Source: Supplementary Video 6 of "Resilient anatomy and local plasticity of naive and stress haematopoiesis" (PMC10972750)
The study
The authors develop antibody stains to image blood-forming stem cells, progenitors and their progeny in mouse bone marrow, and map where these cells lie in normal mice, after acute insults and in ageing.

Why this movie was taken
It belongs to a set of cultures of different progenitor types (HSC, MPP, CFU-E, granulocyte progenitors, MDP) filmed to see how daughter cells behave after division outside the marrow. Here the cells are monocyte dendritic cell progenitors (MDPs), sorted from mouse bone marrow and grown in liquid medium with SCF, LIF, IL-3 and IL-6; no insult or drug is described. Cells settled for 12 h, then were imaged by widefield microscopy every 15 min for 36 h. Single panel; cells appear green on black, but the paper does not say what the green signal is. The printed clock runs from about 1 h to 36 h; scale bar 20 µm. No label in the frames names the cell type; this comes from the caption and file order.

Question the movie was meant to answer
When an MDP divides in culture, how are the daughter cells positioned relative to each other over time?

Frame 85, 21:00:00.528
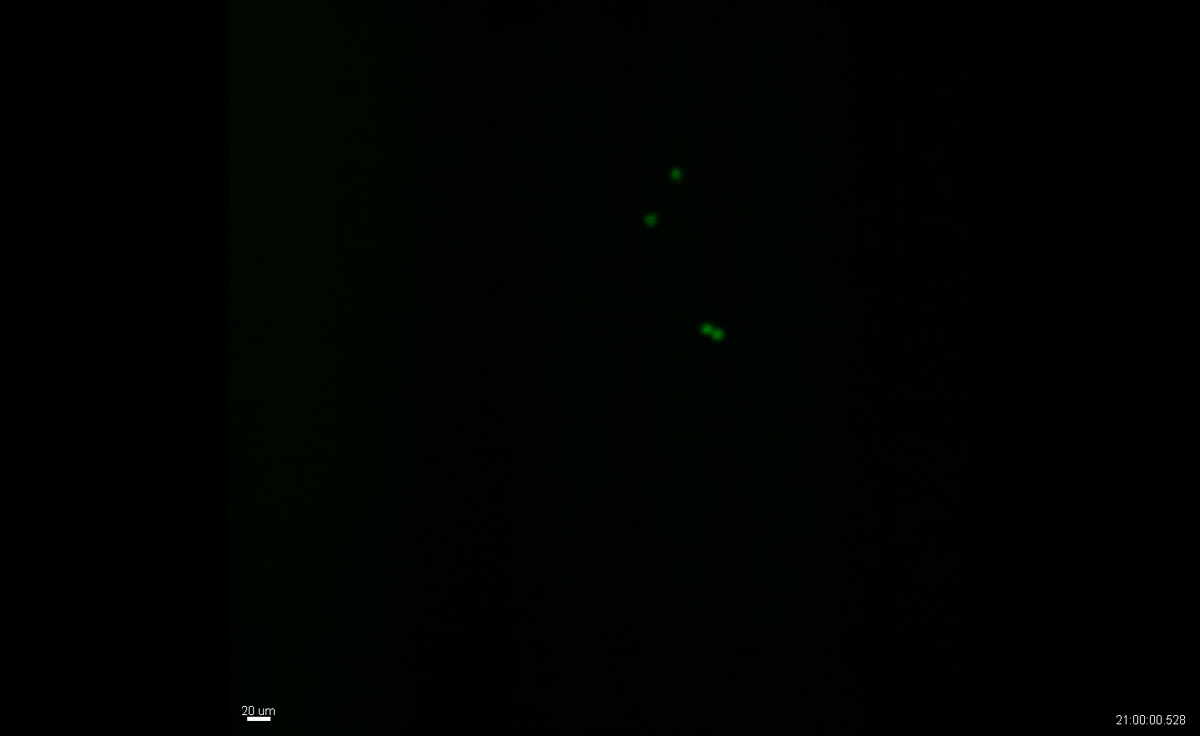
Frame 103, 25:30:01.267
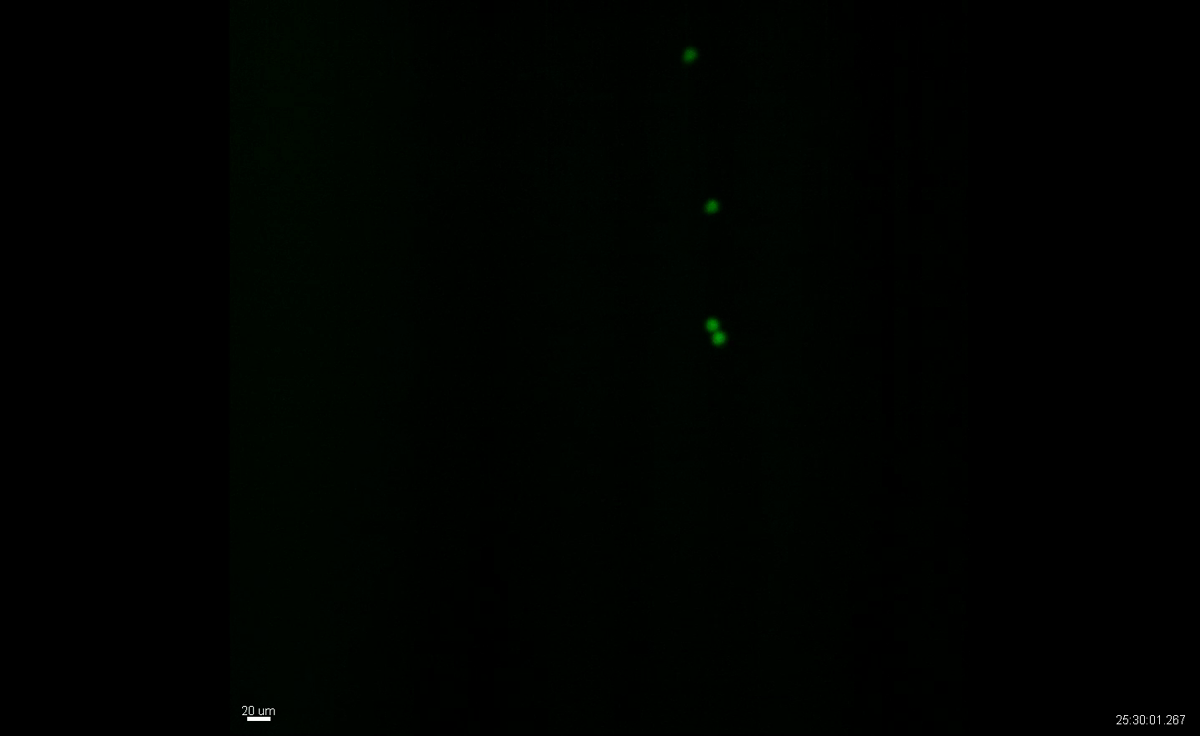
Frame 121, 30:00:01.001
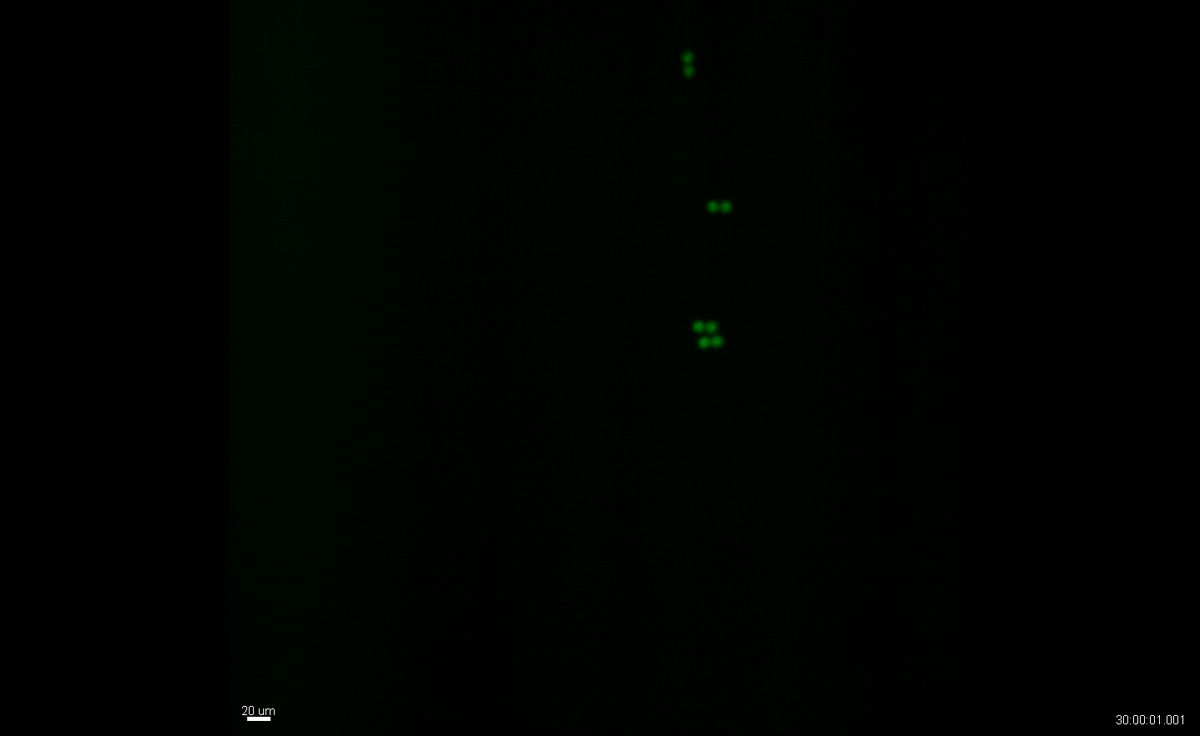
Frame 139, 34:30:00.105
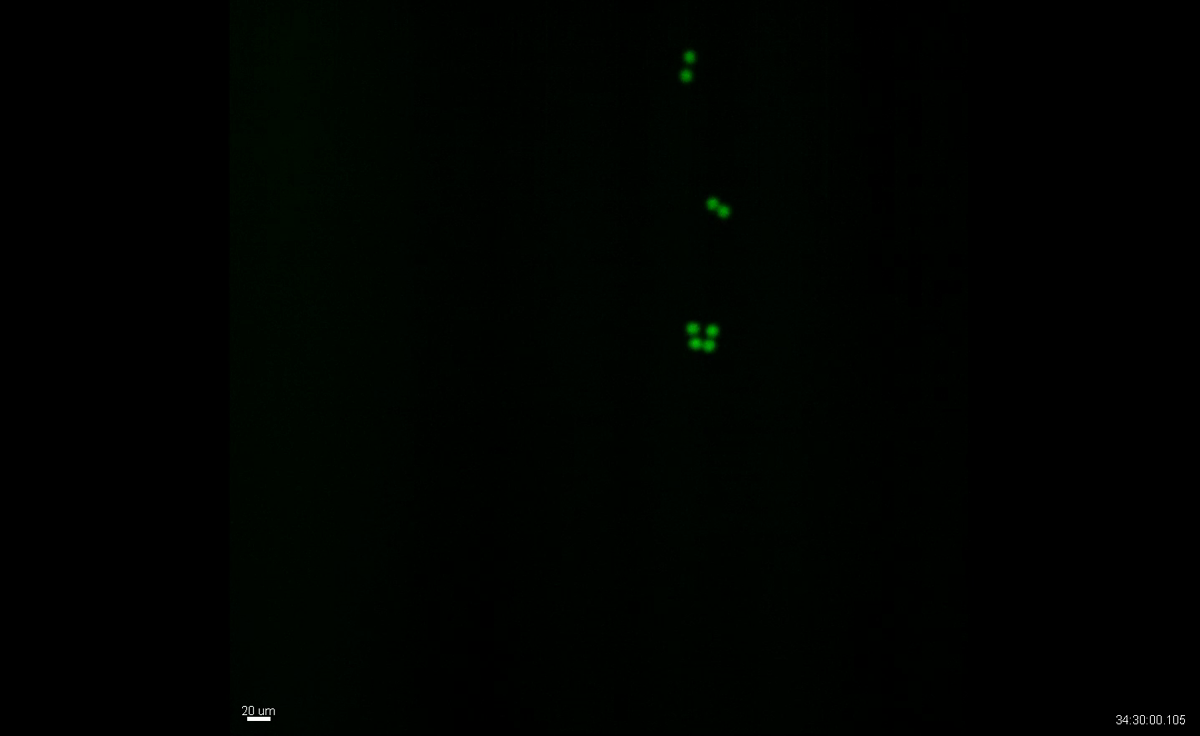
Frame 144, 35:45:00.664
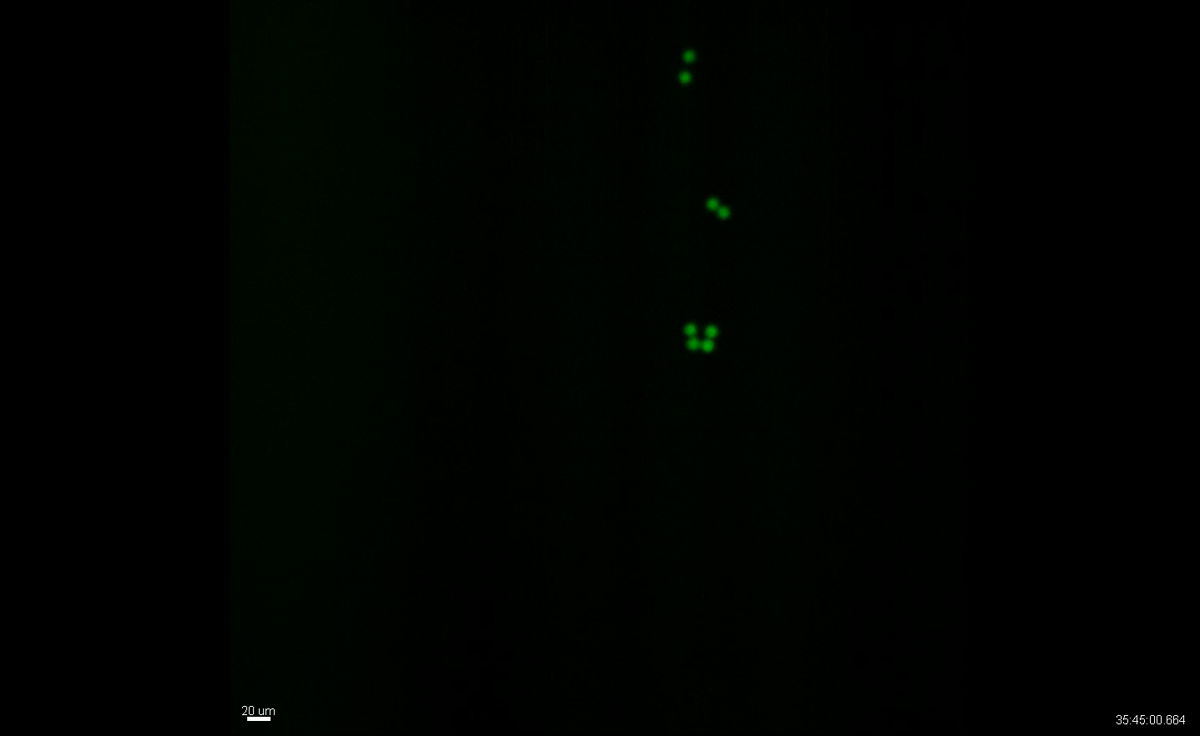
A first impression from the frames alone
Separate cells fall still together near 25:30, about 4 h before mitosis, and the attached pair's rotation slows at about the same time. The two mobile cells, more than 120 µm apart, stop near 25:30 and hardly move until they divide at 29:15-29:30. The attached pair's axis turns about 30 degrees between 23:00 and 25:30 but only about 10 degrees between 25:30 and 28:00 (approximate). The founder and the first-generation wanderer both kept moving until about an hour or less before dividing, so the stop is not simply what these cells do before mitosis. A change felt across the field (calmer medium, altered substrate, depleted or secreted factor) or a lineage-timed loss of motility or gain of adhesion would each fit. If the pair's rotation really slows with the others, a shared cause gains weight.

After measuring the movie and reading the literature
Sister blood progenitors stop crawling hours before dividing
In one clone of monocyte-dendritic progenitors, two sisters 127 µm apart came to rest within about a quarter hour of each other some four hours before dividing, but their aunt cell had stopped about 11.5 hours earlier while her own sister crawled on, so the stop did not need a change across the whole dish; its cause is untested.

The tests that would decide the cause cannot be run here: there is no second MDP clone or field, no bead, and no cycle or adhesion reporter. What follows rests on one clone.

The stop is real. Two second-generation sisters, 127 µm apart, last lay more than 5 µm from their resting places at 25:00 and 25:15, and both divided at 29:15-29:30. They agree within one frame for thresholds from 3 to 10 µm, but differ by four frames at 2 µm. Their slowing began at different times: about 22:45 in one, 24:30 in the other. The attached pair adds no support. Its turning did fade, but equally slow stretches came before, so nothing marks 25:30.

The first reader missed a key comparison. The settled first-generation cell stopped at about 13:30 and divided at about 18:00, while its sister moved 60 µm net in the same field. A stop of about four hours before mitosis was thus seen in 3 of 5 trackable cells; the founder and the wanderer, 2 of 5, crawled to within an hour or so of division. The stop needs no change across the dish, though a separate field-wide change at 25 h is not excluded.

I favour a cell-intrinsic or lineage-linked loss of motility, with same-age sisters in step (about 60%). Stopping rises by generation, 0 of 1, 1 of 2, 2 of 2, and third-generation clusters move little for six hours. Several measurements count against a stronger version. Sister speeds are uncoupled while moving. The cycle position of the stop, about 0.6, shifts with threshold, from 0.54 to 0.74. There are only two independent stop times, and generation cannot be separated from time in culture. Chance is a serious rival: two random stops fall within one frame 5% of the time and within six frames 26%.

A further pattern is suggestive only. Cells crawling until mitosis had daughters that separated (2 of 2), and cells already still had daughters that stayed within 20 µm (5 of 5). These are related cells, staying together is the norm for MDP in the paper, and in stem-cell and multipotent movies the rule fails in 2 of 2.

The paper analyses only the two hours after division. The nearest known result, in human CD34+ clones, already has coincident switching between moving and round forms in sisters, and round cells giving round daughters. What is left as new is the measured stop before mitosis in mouse MDP, in 3 of 5 cells of one clone.

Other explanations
1. Chance coincidence of two stops, about 20%. Independent uniform stop times would fall within 1 frame 5% of the time and within 6 frames 26%. For: unlike onsets, no speed coupling while moving, temporary 1-h halts in S (frames 38-45) and A1 (from frame 87). Against: both rests last until mitosis.
2. Field-wide change, about 10%. For: shared end point. Against: S stopped at about 13:30 while W moved; displacement vectors of moving sisters are uncorrelated (cosine 0.07 and -0.01), so no common flow carried them; rotation does not fall distinctively. No beads or second field, so a later, separate field-wide change at 25 h is not excluded.
3. Phototoxicity or culture ageing, about 8%. For: motility declines with time as well as generation, and these cannot be separated in one clone. Against: all four second-generation cells divided; S stopped early.
4. Imaging artefact, about 2%. Positions and intensities change at every listed frame; jitter is about 1 µm.

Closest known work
Nearest, PMC5531424 (opened, keyword passages): human CD34+ clones switch between polarised, actively moving and round forms; in some sister pairs switches 'coincided almost perfectly', while other sisters differed; round cells always gave round daughters, so the round share rises. Same: concordant sister switches, divergent sisters, transmitted loss of the moving form. Left as new: mouse MDP, and positions measured showing a stop about 4 h before mitosis in 3 of 5 cells.
PMC10553821 (opened): newborn skin mesenchymal cells migrate fast for 3 h, then low motility. Same: moving after birth, quiet later. Differs: tissue, timing.
PMC9519589 (opened): motility falls with commitment in the erythroid branch. Same: state-linked decline. Differs: lineage, no sister-stop timing.
PMC3875446 (search abstract only): colon cancer cells more motile in S/G2/M, the opposite direction.
PMC5548907 (opened): nothing relevant found by keyword.

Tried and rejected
Shared flow (vector correlation about zero). Speed coupling of moving sisters (none; this counts against a general sister synchrony). Fixed cycle position (0.59-0.62 at 4-5 µm thresholds, but threshold-dependent). Rotation change point at 25:30 (not distinctive). Brightness as cycle clock (flickers in all cells). CFU-E movie as many-cell test (cells clump and lose signal; median step falls over 24 h, which would also fit culture ageing; not relied on). Automatic linking first merged the sisters and was redone; S/W identity before frame 36 is uncertain because they pass close, without effect on later stops. The GP pair reorients throughout 7.5 h while attached, so turning of a pair is ordinary. One script failed midway and was rerun.

